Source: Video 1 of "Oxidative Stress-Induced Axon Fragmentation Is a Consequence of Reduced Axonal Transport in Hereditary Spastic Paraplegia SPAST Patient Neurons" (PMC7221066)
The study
The authors reprogram skin fibroblasts from healthy controls and SPAST patients into induced pluripotent stem cells, differentiate these into forebrain neurons, and compare their axons, including microtubules, organelle movement and response to hydrogen peroxide, with and without tubulin-binding drugs. SPAST encodes spastin, a microtubule-severing protein.

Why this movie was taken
It is the healthy-control example for the live imaging of peroxisomes in axons; a companion movie shows patient axons. Peroxisomes are labelled with GFP (green spots); the axon itself is not labelled. The label reads "Control axon"; two red lines appear to mark out one axon, with "Distal" at the top and "Proximal" at the bottom. Single panel, no drug treatment stated. The movie covers two minutes in 121 frames, so about 1 s per frame (inferred); no clock is printed. Scale bar 10 µm.

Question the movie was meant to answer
How do individual peroxisomes behave in a control axon over two minutes: do they move, in what manner, how far, how fast and in which direction?

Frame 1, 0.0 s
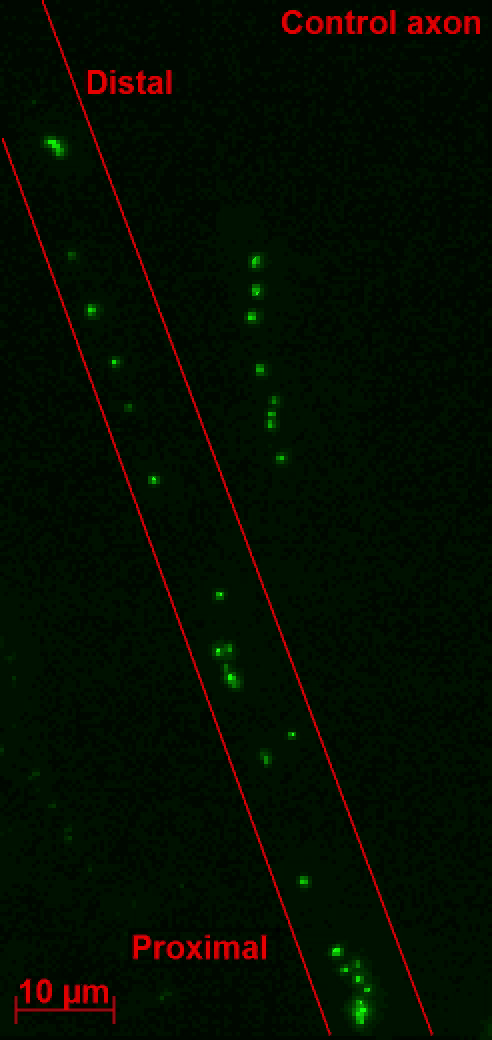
Human forebrain axons like this control one are long and thin, with peroxisomes strung along them. These small organelles break down very-long-chain fatty acids and both produce and destroy hydrogen peroxide, so their distribution affects how the axon copes with oxidative stress. In axons generally, microtubules point their plus ends away from the cell body; kinesins carry cargo distally and dynein carries it back. Spastin severs microtubules and so helps shape these tracks, and losing some of it could alter transport. This control axon, with two working SPAST copies presumed, sets the baseline: which peroxisomes travel, which way, how fast and for how long.

At the start, the GFP-labelled peroxisomes are sparsely and unevenly distributed over roughly 90 µm of axon. Many sit alone, several micrometres apart, while others gather midway along and at the proximal end. The larger bright patches, including the elongated one near the distal end, could be several peroxisomes lying close together or single enlarged ones; this resolution cannot separate them. A second row outside the marked axon probably lies in a neighbouring neurite. Because the axon and its microtubules are unlabelled, peroxisome paths must reveal the tracks. One frame cannot show which peroxisomes are moving; in other cells most are stationary or jiggling at any moment, with few making long runs.

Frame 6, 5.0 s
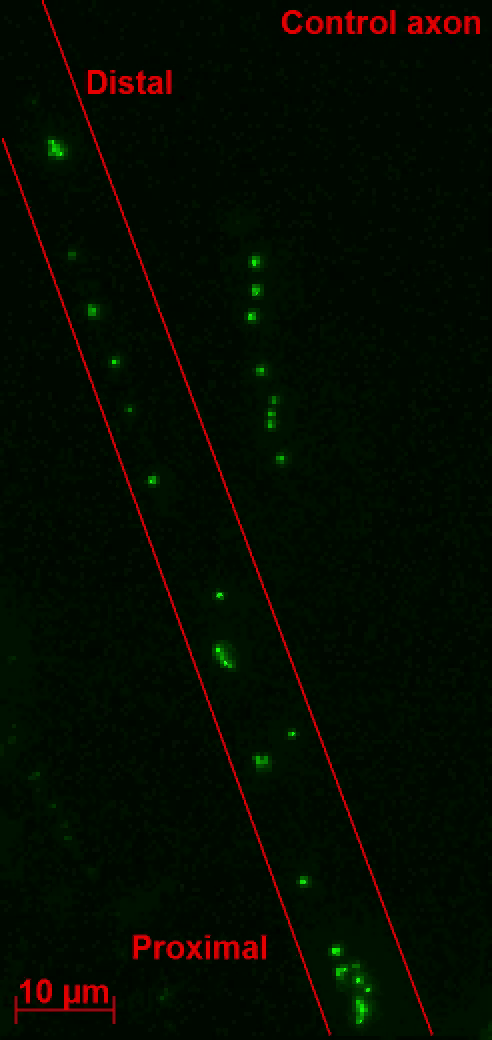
Most peroxisomes stay put while a few are actively carried. One leaves the mid-axon group and travels about 8 µm proximally in 5 s, slowing briefly around 2–3 s, and reaches a stationary peroxisome, where the two can no longer be separated. Its average of about 1.7 µm/s and its steady direction are too fast and straight for diffusion, so dynein probably pulls it along microtubules. Its stretched outline when fast and compact one when slow suggest blur during exposure rather than a change in shape.

In the proximal group, another peroxisome appears to move about 3 µm distally, at roughly 1 µm/s, and stops beside a neighbour, as expected of kinesin transport. This axon therefore carries traffic both ways.

The peroxisomes left in the mid-axon group shift by about a micrometre and close up, and the large distal patch changes outline; these could be tethered organelles jostling. Contact alone does not show that peroxisomes fuse.

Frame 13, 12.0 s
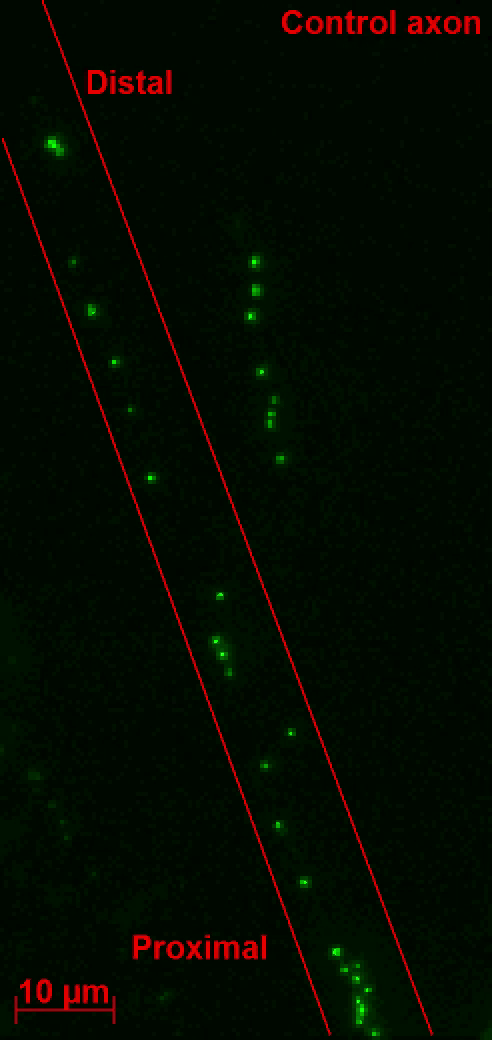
A second proximal run follows the first: at about 5–6 s one peroxisome leaves the pair formed when the earlier traveller arrived, and another stays near the original spot. The earlier traveller probably just paused and resumed, although identity was lost while they overlapped. Their clean separation argues against fusion. The mover covers about 6.5 µm by 10 s, at roughly 1–2 µm/s, then hardly moves through 12 s in a stretch with no other visible peroxisome. Dynein-driven cargo elsewhere also alternates runs and pauses; here the cause could be motor detachment, tethering or an obstacle on the track.

The mid-axon group spreads over a few seconds into three peroxisomes, the outer ones shifting about 1 µm in opposite directions. That patch was therefore probably several organelles crowded together, though division cannot be excluded. A faint distal peroxisome also shifts just under 1 µm proximally. Most others hold position, so long runs remain rare.

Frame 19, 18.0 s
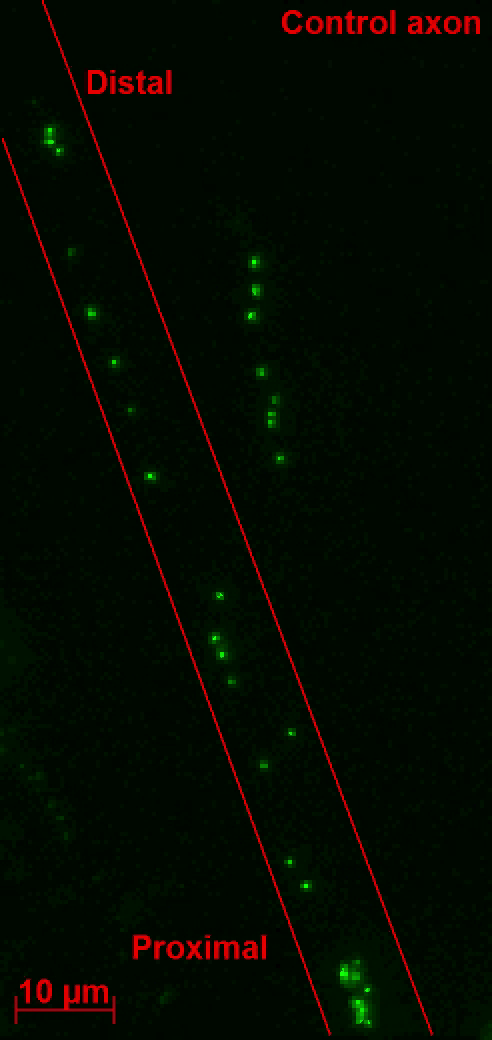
The paused traveller resumes its proximal journey, first creeping at about 0.5 µm/s from 12 to 16 s, then roughly doubling its speed. It covers about 4 µm and ends nearly 3 µm short of the next stationary peroxisome. Its pause was therefore temporary. Dynein probably re-engaged, with the slow phase reflecting drag, partial tethering or opposing kinesin; the movie cannot distinguish these.

At the distal edge of the proximal group, a bright peroxisome stationary until 16 s then travels about 2 µm proximally and joins its neighbours. A peroxisome can thus switch from parked to moving within a second; its timing alongside the first mover's acceleration may be coincidence.

The large distal patch separates into at least three spots as one shifts about 1 µm distally, favouring clustered peroxisomes over one enlarged organelle. The faint peroxisome nearby drifts about 1 µm distally, reversing its earlier shift, so that movement was not the start of a sustained proximal run.

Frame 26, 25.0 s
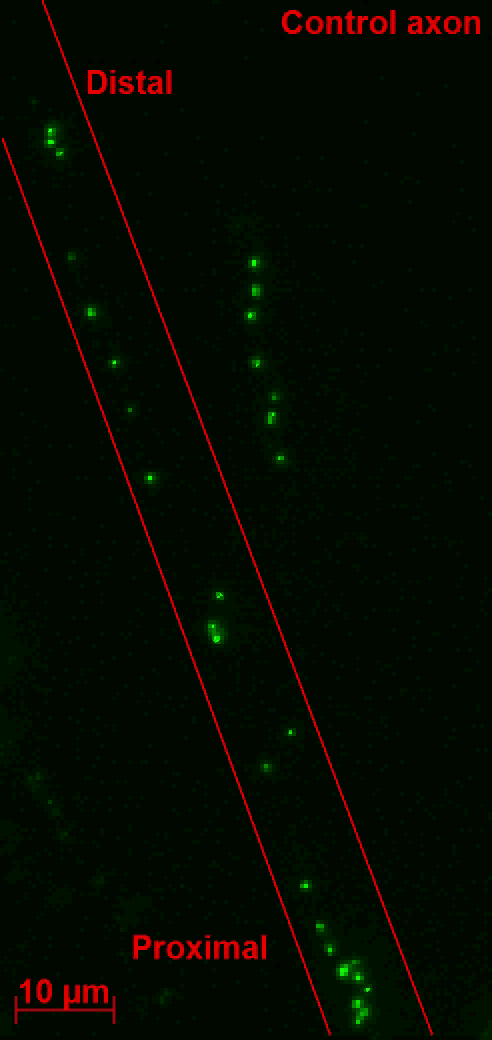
The proximal traveller gets past a parked peroxisome instead of being blocked by it. It smears toward the neighbour at 19 s, overlaps it at 20 s, and by 22 s one peroxisome lies beyond while another remains at the original site. The simplest reading is bypass, perhaps along another microtubule, although an exchange of places cannot be excluded. It covers about 7 µm in 7 s, slowing to roughly 0.6 µm/s after 22 s. If one organelle made all these runs, dynein has probably carried it about 26 µm in 25 s.

Distal traffic also appears. In the mid-axon group, the most proximal of the three peroxisomes moves distally and merges with the middle spot by 22 s; the combined spot then shifts another 1.5 µm distally. By 25 s one peroxisome emerges nearly 3 µm distal to the proximal group, toward the oncoming traveller. Kinesin probably drives these moves, since nearby stationary peroxisomes rule out whole-axon drift.

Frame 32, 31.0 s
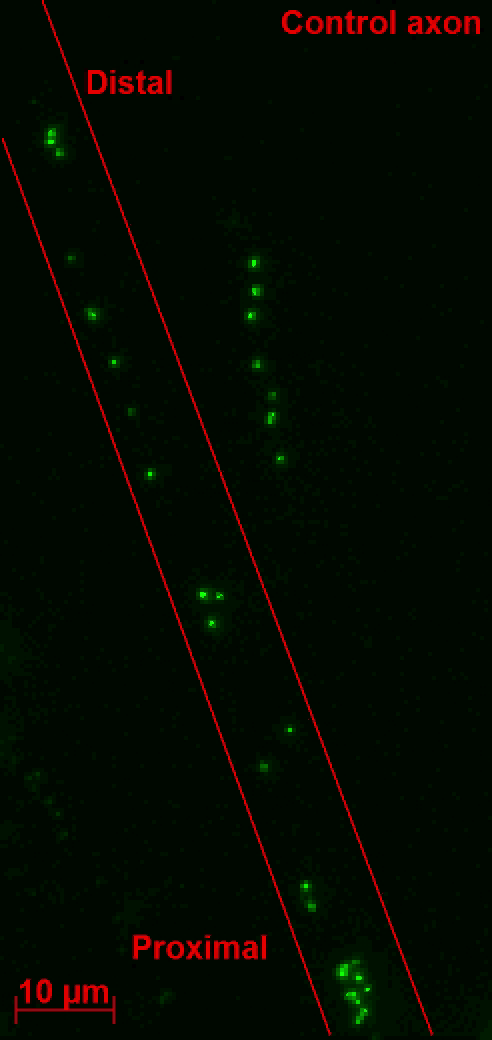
Opposing traffic meets on the same stretch of axon and does not jam. The proximal traveller and the distally moving peroxisome close to an overlapping smear by 26 s, and by 27 s only one peroxisome lies distal to the proximal group. It then heads distally, ending about 2 µm short of the parked peroxisome. The simplest reading is that the two passed on separate tracks: the kinesin-driven one covered about 4.5 µm at 0.8 µm/s, while the dynein-driven one joined the group, where an extra spot appears. Both could instead have reversed, since identity was lost during overlap.

In the mid-axon group, all three peroxisomes overlap in one patch at 27 s, but only two spots emerge. One runs about 3 µm distally in 3 s, slowing from roughly 1.6 to 0.6 µm/s before halting. It is brighter than any of the three was beforehand, so it probably holds two peroxisomes travelling together, although fusion cannot be excluded. It stops beside a stationary neighbour, about 1.7 µm to its side, so these probably occupy different tracks, or even adjacent neurites. Most others, especially distally, remain parked.

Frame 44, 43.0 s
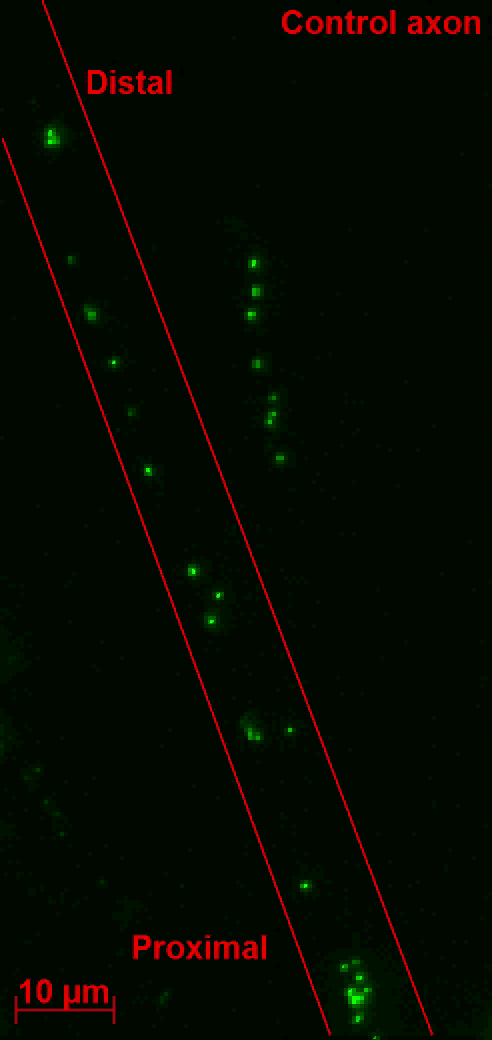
The axon now shows its longest distal run so far, probably driven by kinesin. The peroxisome that had stopped about 2 µm short of a parked neighbour gets past it by 33 s, and the neighbour stays in place, so this is most simply another bypass. It covers about 18 µm in 12 s, averaging 1.5 µm/s. It runs at 1.5–2 µm/s until 39 s, almost halts until 41 s, then advances again.

Ahead of it, a previously parked peroxisome creeps about 3 µm distally from 33 to 39 s, at roughly 0.4–0.5 µm/s, before slowing. It started while the faster one was still far behind, so it was not pushed. Different motor engagement or tethering could explain the speed gap. By 43 s the two form one patch, probably overlap rather than fusion.

One of the side-by-side mid-axon pair also advances about 2 µm distally by 35 s, then nearly stops. The large distal cluster compacts again, as expected of jostling organelles, while most others remain parked.

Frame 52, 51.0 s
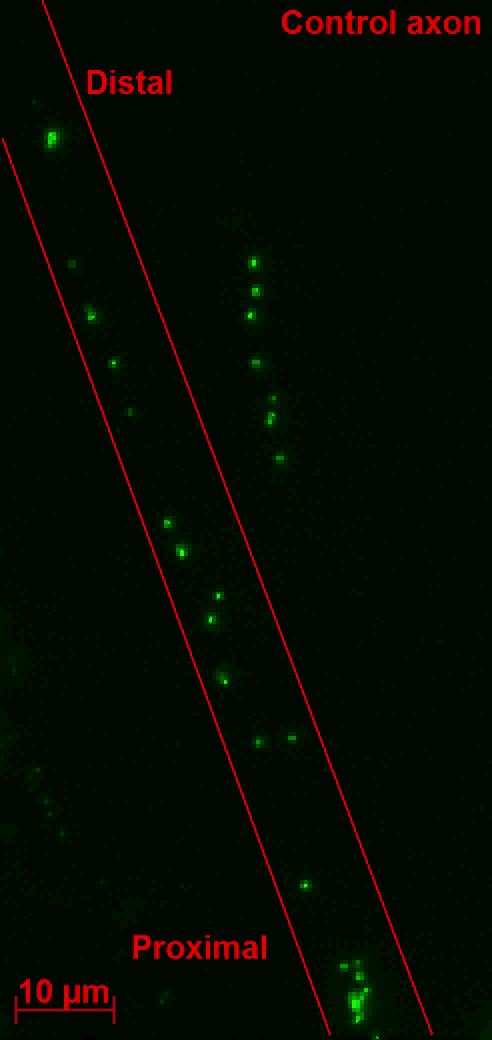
Both directions of transport restart at separate points along the axon. A distal peroxisome, parked at 43 s, runs about 6 µm proximally by 46 s, peaking near 3 µm/s, then holds still. The abrupt start, straight path and stop suggest a dynein burst ended by motor detachment or tethering. It halts with no visible peroxisome in contact, so crowding by other peroxisomes is an unlikely cause.

The patch formed by the two distally moving peroxisomes separates at 44 s, so they had overlapped rather than fused. One stays near the meeting point. The other advances about 5 µm by 51 s: roughly 1.2 µm/s until 46 s, about 0.25 µm/s until 50 s, then fast again. Which is the earlier long-distance runner is unknown.

The peroxisome that had nearly stopped now creeps about 2 µm distally, quickening after 48 s, and ends about 3 µm from the halted proximal traveller. Pauses here are thus often reversible. Most others remain parked.

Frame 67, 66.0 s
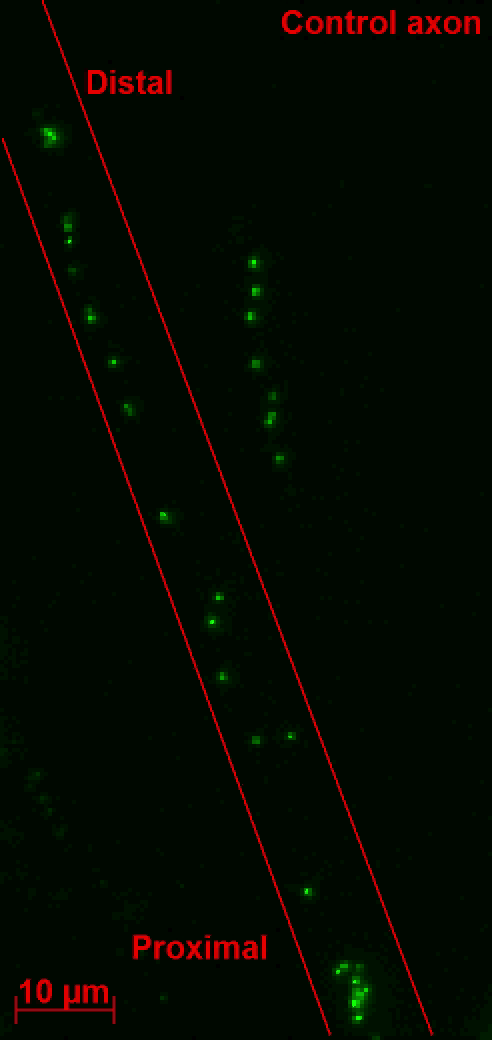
The axon now carries its longest and fastest distal run so far, probably kinesin-driven. The creeping spot that had begun to quicken, probably a pair of peroxisomes, most simply overtakes the halted proximal traveller by 54 s, because one spot remains at that site. It then runs without a visible pause, about 33 µm in 15 s and mostly at 2–2.7 µm/s, past four parked peroxisomes. These stay in place, so crowding does not block the track. By 66 s it is about 9 µm short of the distal cluster.

The runner sheds a companion on the way. At 61 s a dimmer spot is left behind, turns and moves about 2.5 µm proximally, joining a faint parked peroxisome by 63 s. That site more than doubles in brightness, while the runner loses about a third. Two peroxisomes travelling in tandem, one of which switched to dynein, is the simplest reading; division of one organelle is also possible.

Farther proximally, a peroxisome moves about 3 µm distally by 54 s, pauses, then returns near its starting point by 58 s. It stays distinct from its neighbours, so this is a genuine reversal. The control of opposing motors probably shifted, although elastic recoil from a tether could also bring it back.

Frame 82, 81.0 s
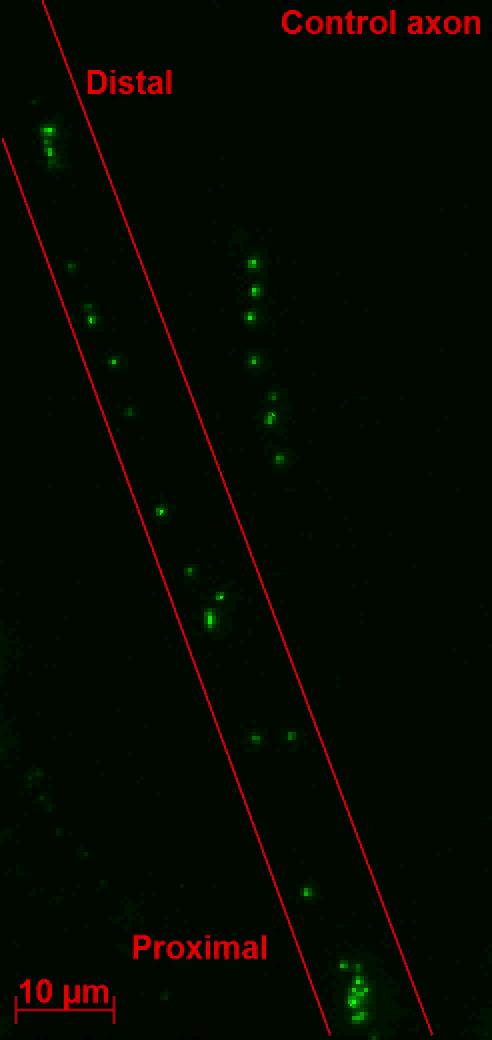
The distal cluster now exchanges peroxisomes with the travelling traffic. The fast distal runner slows to about 1.4 µm/s on approach and is lost within the cluster at 71 s. Two peroxisomes then leave distally. The first, probably driven by kinesin, emerges at 72 s and runs at nearly 3 µm/s, leaving view around 77 s. The second, out by 74 s, is about 6 µm beyond the cluster at 75 s, then reverses and is back by 78–79 s at roughly 1.7 µm/s, probably after a switch to dynein. The cluster becomes dimmer than before the runner arrived, then brightens on the return, so at least one resident had probably left; which of the two is the runner is unknown. By 81 s a peroxisome begins to extend from the cluster's proximal side.

Farther back, the peroxisome that joined a parked one at 63 s leaves at 68 s. The parked spot returns to its earlier brightness, so the two had probably overlapped rather than fused. The mover travels about 16 µm proximally by 76 s, near 2 µm/s, past a parked neighbour, then barely creeps; dynein has probably detached or been restrained.

In the mid-axon group, another peroxisome advances about 4 µm distally by 74 s, slowing beside a neighbour. The two jostle and overlap by 81 s, which does not show fusion.

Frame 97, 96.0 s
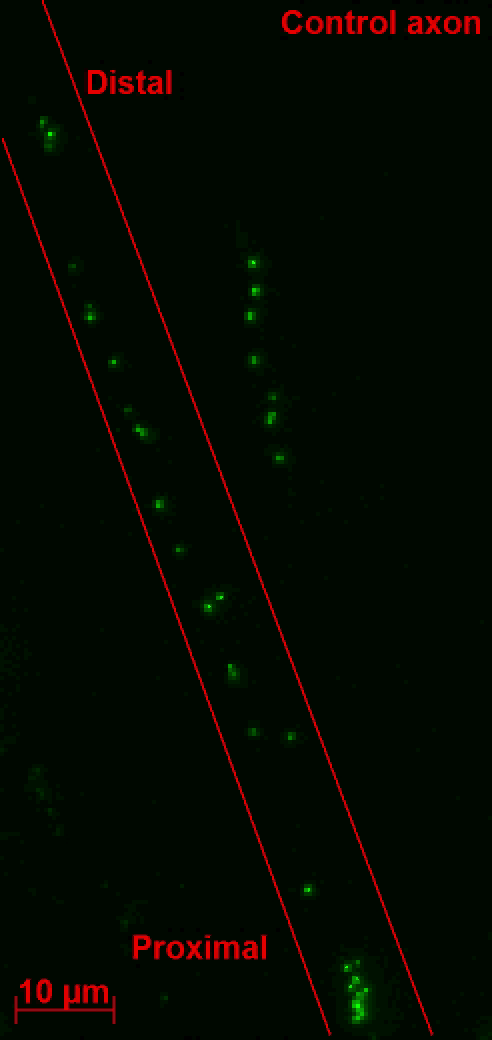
Long-range transport now runs proximally out of the distal cluster, probably driven by dynein. A peroxisome leaves as the cluster becomes more compact. It moves at roughly 2.5–3 µm/s until 88 s, slows to about 0.5 µm/s until 93 s, then speeds up again, covering about 30 µm by 96 s. Four parked peroxisomes remain behind it, so long runs can pass parked cargo in both directions. It is probably the peroxisome that turned back and rejoined the cluster at 78–79 s, since it is about as bright and the cluster dims to the level it had while that one was outside; a resident could have left instead.

In the mid-axon group, the overlapping pair separates, again favouring contact over fusion. One peroxisome travels about 4 µm proximally by 84 s, pauses, then returns distally and most simply passes the bright pair by about 2 µm at 93 s. By 96 s a peroxisome is about 7 µm proximal to that pair, probably the same one reversing twice, which suggests shifting control of opposing motors. A fainter neighbour steps about 2.5 µm distally after 91 s. Most others stay parked.

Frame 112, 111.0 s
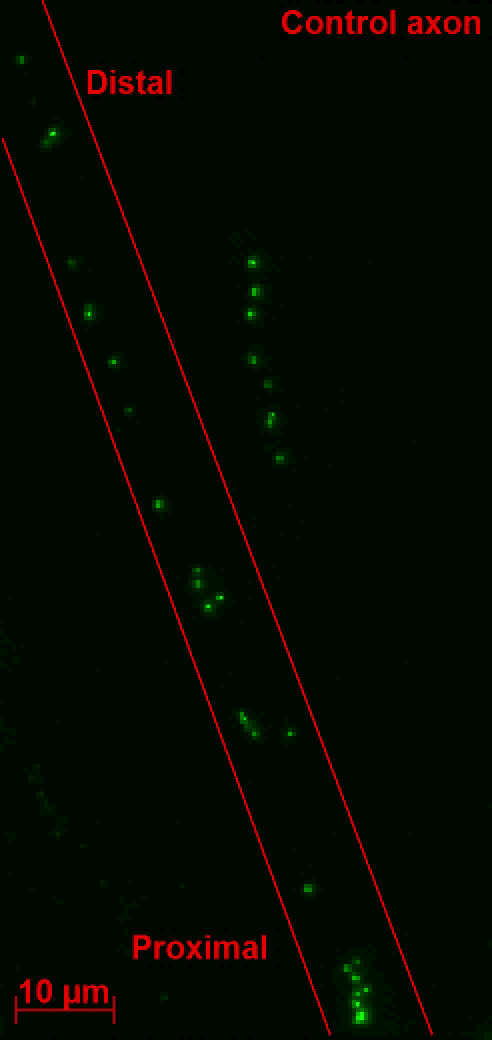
Dynein probably continues the long proximal run, which passes more parked peroxisomes before slowing. The runner advances at about 1.5 µm/s until 98 s and at nearly 3 µm/s until about 106 s. It then slows to roughly 0.7 µm/s and ends beside a parked peroxisome. This adds about 31 µm in 15 s, making roughly 60 µm since the distal cluster if one organelle made the whole journey.

In the mid-axon group it meets the peroxisome that had reversed, now returning distally at about 0.7 µm/s. Identity is lost around 104 s, so passing is simplest but an exchange is possible. The one left there pauses beside the bright pair, then moves nearly 4 µm distally after 108 s. A fainter neighbour drifts about 3 µm proximally by 104 s and stops.

Another peroxisome leaves the distal cluster, moves about 7 µm distally by 101 s, probably by kinesin, and parks. The cluster shrinks accordingly, supporting a group of separate organelles. Most others remain parked.

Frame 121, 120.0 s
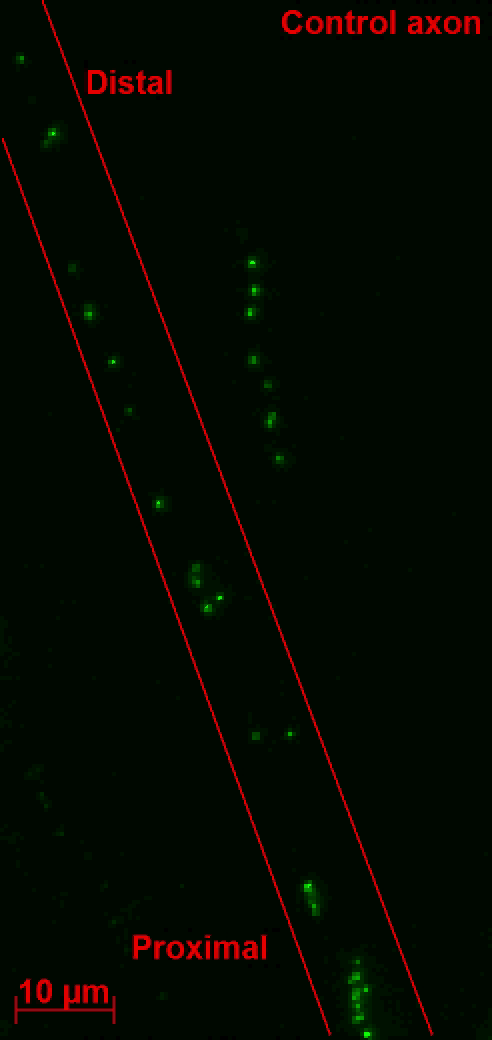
Dynein probably keeps the long-distance runner moving proximally to the end of the movie, with one more slowdown. The runner overlaps the parked peroxisome at 112 s and most simply passes it, because a spot stays there. It covers about 6 µm in the next 2 s, slows to 1 µm/s or less until 117 s, then stretches into a chain as it speeds up again. If one organelle did all this, it has travelled nearly 80 µm since leaving the distal cluster.

From the proximal group, another peroxisome leaves distally at about 1.3 µm/s, probably by kinesin. By 120 s the two movers and a parked peroxisome can no longer be told apart in one elongated patch, so passing or stopping is unresolved. The group's brightest peroxisome also shifts about 2 µm proximally.

Over two minutes, most peroxisomes in this control axon stay parked, while a few run both ways at roughly 1–3 µm/s, with pauses, reversals and little sign of blockage by parked cargo.

